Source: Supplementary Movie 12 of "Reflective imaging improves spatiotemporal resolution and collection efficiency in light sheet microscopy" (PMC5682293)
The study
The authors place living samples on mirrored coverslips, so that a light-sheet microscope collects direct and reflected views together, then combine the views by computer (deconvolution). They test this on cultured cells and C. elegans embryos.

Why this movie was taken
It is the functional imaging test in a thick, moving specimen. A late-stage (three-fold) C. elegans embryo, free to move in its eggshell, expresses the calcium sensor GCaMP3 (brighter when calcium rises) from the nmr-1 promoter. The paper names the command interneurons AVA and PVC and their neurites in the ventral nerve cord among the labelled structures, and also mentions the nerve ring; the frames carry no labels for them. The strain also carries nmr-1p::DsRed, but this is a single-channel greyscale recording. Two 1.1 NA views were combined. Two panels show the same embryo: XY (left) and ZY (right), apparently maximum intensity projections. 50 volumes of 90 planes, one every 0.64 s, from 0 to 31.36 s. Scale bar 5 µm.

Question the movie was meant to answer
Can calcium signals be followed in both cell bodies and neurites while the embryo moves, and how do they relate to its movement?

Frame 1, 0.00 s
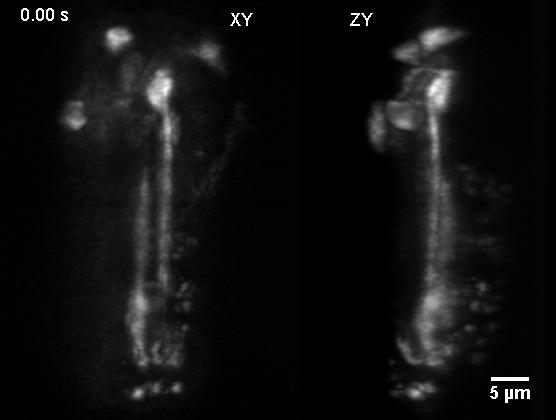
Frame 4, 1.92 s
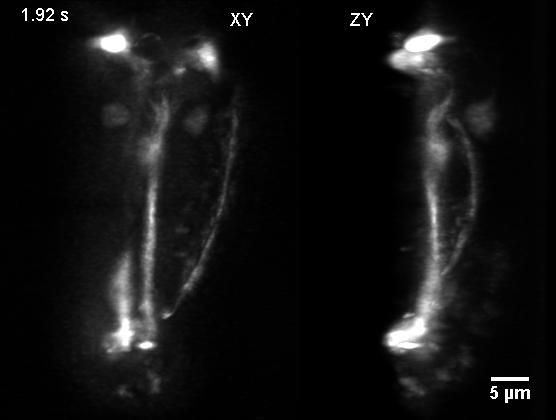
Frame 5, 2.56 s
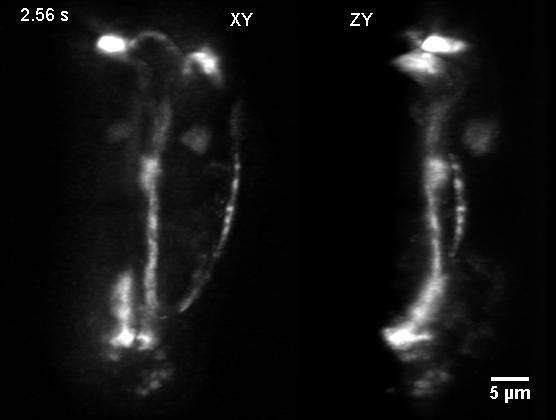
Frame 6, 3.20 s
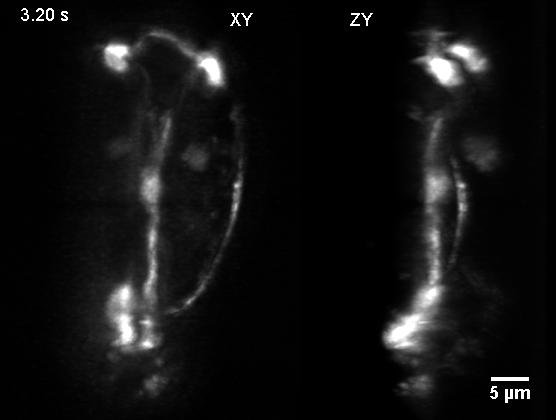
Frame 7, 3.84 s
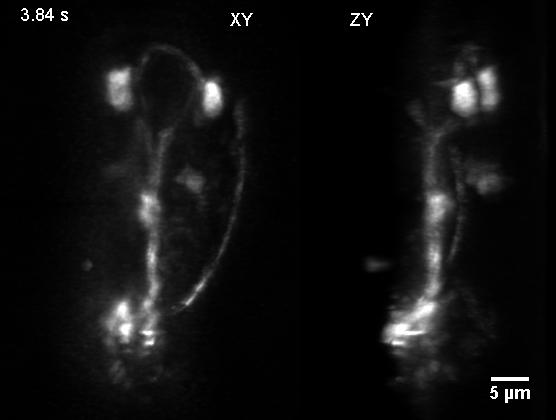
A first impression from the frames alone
The apparent 2.3-fold brightening of the head pair at 1.92 s may be an exchange of cells, not a calcium rise. Frames: in frame 1 the paired cells flank the midline only about 5-7 µm ahead of the bright cord cell. In frame 4 the bright pair sits roughly 11-14 µm ahead of the cord swelling, and keeps about 11-16 µm spacing through frame 9. The two dim cells that appear in frame 4 lie about 5 µm ahead of the swelling with lateral offsets close to those of the frame 1 pair, and at least one keeps about 3-5 µm spacing afterwards. The nerve ring also becomes visible only with the bright pair. Inference: when the cord jumped about 7-8 µm in one volume, the original pair may have slid with it and become the dim pair, while a brighter, more anterior pair and the ring came in from the end of the shell. Against this, the bright pair's position and depth match the original pair well, and the dim cells lie several µm deeper than the original pair. The notes treated unchanged position as evidence of identity; in a sliding body it may be coincidence. This would remove one of the two best calcium candidates.

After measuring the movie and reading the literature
Brightening pair replaced another pair; rise remains
When a worm embryo jerked its head about 1.9 seconds into one recording, one pair of nerve cells probably swung into the place of another, so the 'same spot' brightening compares different cells, but the cell the authors label AVA, one of the arriving pair, still looks about three times brighter.

The embryo's first large movement falls between 1.28 and 1.92 s. A pair of labelled cell bodies near the top of the shell then seems to brighten in place. The first reader suspected different cells. For this one jump in one embryo that is probably right, with two corrections. The tests that would settle it, continuous 3D tracks or the DsRed channel, cannot be run here.

The geometry is as described. The cord cell slides 7.3 µm in one volume. The front pair lay 5.5-7.5 µm ahead of it; afterwards the bright pair lies 12-14 µm ahead and a dim pair 4-4.5 µm ahead. The reader overlooked two cells in frames 1-3: L, lateral, and K, beside the cord. So the bright pair need not have come from the end of the shell.

I matched four cells before to four after. With the cord cell included, the exchange (front pair to dim pair; L, K to bright pair) is best of 24 from frame 3 and second, by 0.04 µm, from frame 2. 'Stayed' is eighth both times, and loses in all 500 runs with added position error. But the exchange is best overall in only 69% and 43% of runs, and without the cord cell the two readings fit equally well. Geometry alone thus rests on the cord cell being the same cell. L also starts to move one volume early, and the front pair was already fading.

The source figure carries more weight. In Fig. 5d the authors circle AVA at 0.6 s; fitting my coordinates identifies it as L (3.6 px error, next labelling 12.8). By eye, at 1.9 s they circle the left bright cell. That track, with the cord cell, leaves the exchange best in every run. How they tracked it is not stated, and I found no mention of the front pair's fate.

The reader's consequence does not follow. L goes from 68 to at least 225 units (saturated), K from 61 to 186. Only the 2.3-fold figure, which compares different cells, should go. Whether the rise is all calcium is untested: in Fig. 5i the abrupt step is mainly in the mirror view, the normal view rising slowly, with the peak near 6.5 s, whereas the movie's pair peaks at 1.9-3.2 s.

Seen: two pairs before, two after, their intensities, the authors' circles. Inferred: identity across the unsampled step. Movie 3 shows muscle and cannot test this. The core is already drawn in the paper, so interest is low.

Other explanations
1. Front pair stayed and brightened in place (about 8%). For: positions match within 0.5-3.3 µm; smallest total displacement (9.2 v 10.5 µm rms); equal fit if C is left out. Against: 5.9 µm misfit with C; L,K would have to jump 12.6-14.3 µm; contradicts the authors' circles.
2. Other matchings, mainly A-D1, B-d1, L-D2, K-d2 (about 7%). For: near-equal fit (2.35 v 1.84 µm frame 3; 2.19 v 2.23 frame 2). Against: splits both pairs, jumps of 17.5 µm, puts L at D2 where the authors put it at D1.
3. Bright pair newly entered from the shell end (about 3%). Against: L and K are visible in frames 1-3 and can account for it.
4. Given the exchange, the brightening is depth, orientation or motion, not calcium (about 20%). For: no DsRed; the two raw views differ at the step. Against: L and K are dimmer than A in frames 1-2, so the rise grows with the right cells; both views rise in the following seconds, and the ventral cord rises in both views (Fig. 5i).
5. Splice, global scaling or noise: rejected, since d1, d2 and C do not brighten while D1, D2 saturate.

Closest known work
Nearest: PMC5682293 (opened). Same: Fig. 5d draws the L-to-D1 track and Fig. 5i plots AVA's rise. Left as new: only the explicit statement that the front pair was displaced, which is a correction to a reading of the movie.
PMC5436637 (opened, passages): tracking in a moving worm brain with correction of misidentified neurons. Same hazard; different animals, red reference channel.
PMC9448323 (opened, passages): late embryos make dorsoventral bends; tracking needs manual correction; RIS calcium read against mCherry. Different cells.
Ardiel et al. 2017 (the embryo AVA study): cited, not found in the searches, not opened. PMC8367385, PMC12912725: seen in search only.

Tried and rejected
Rigid fit without the cord cell: no discrimination. Pairwise distances alone: no discrimination among the leading matchings (1.99, 2.15, 2.04 µm). Automatic ZY centroids of B and L slipped to neighbours in frame 2, so those z values were set by eye. Exact fold changes are limited by saturation. The dim pair was not tracked beyond frame 6. Whole-frame scaling and a splice were rejected.

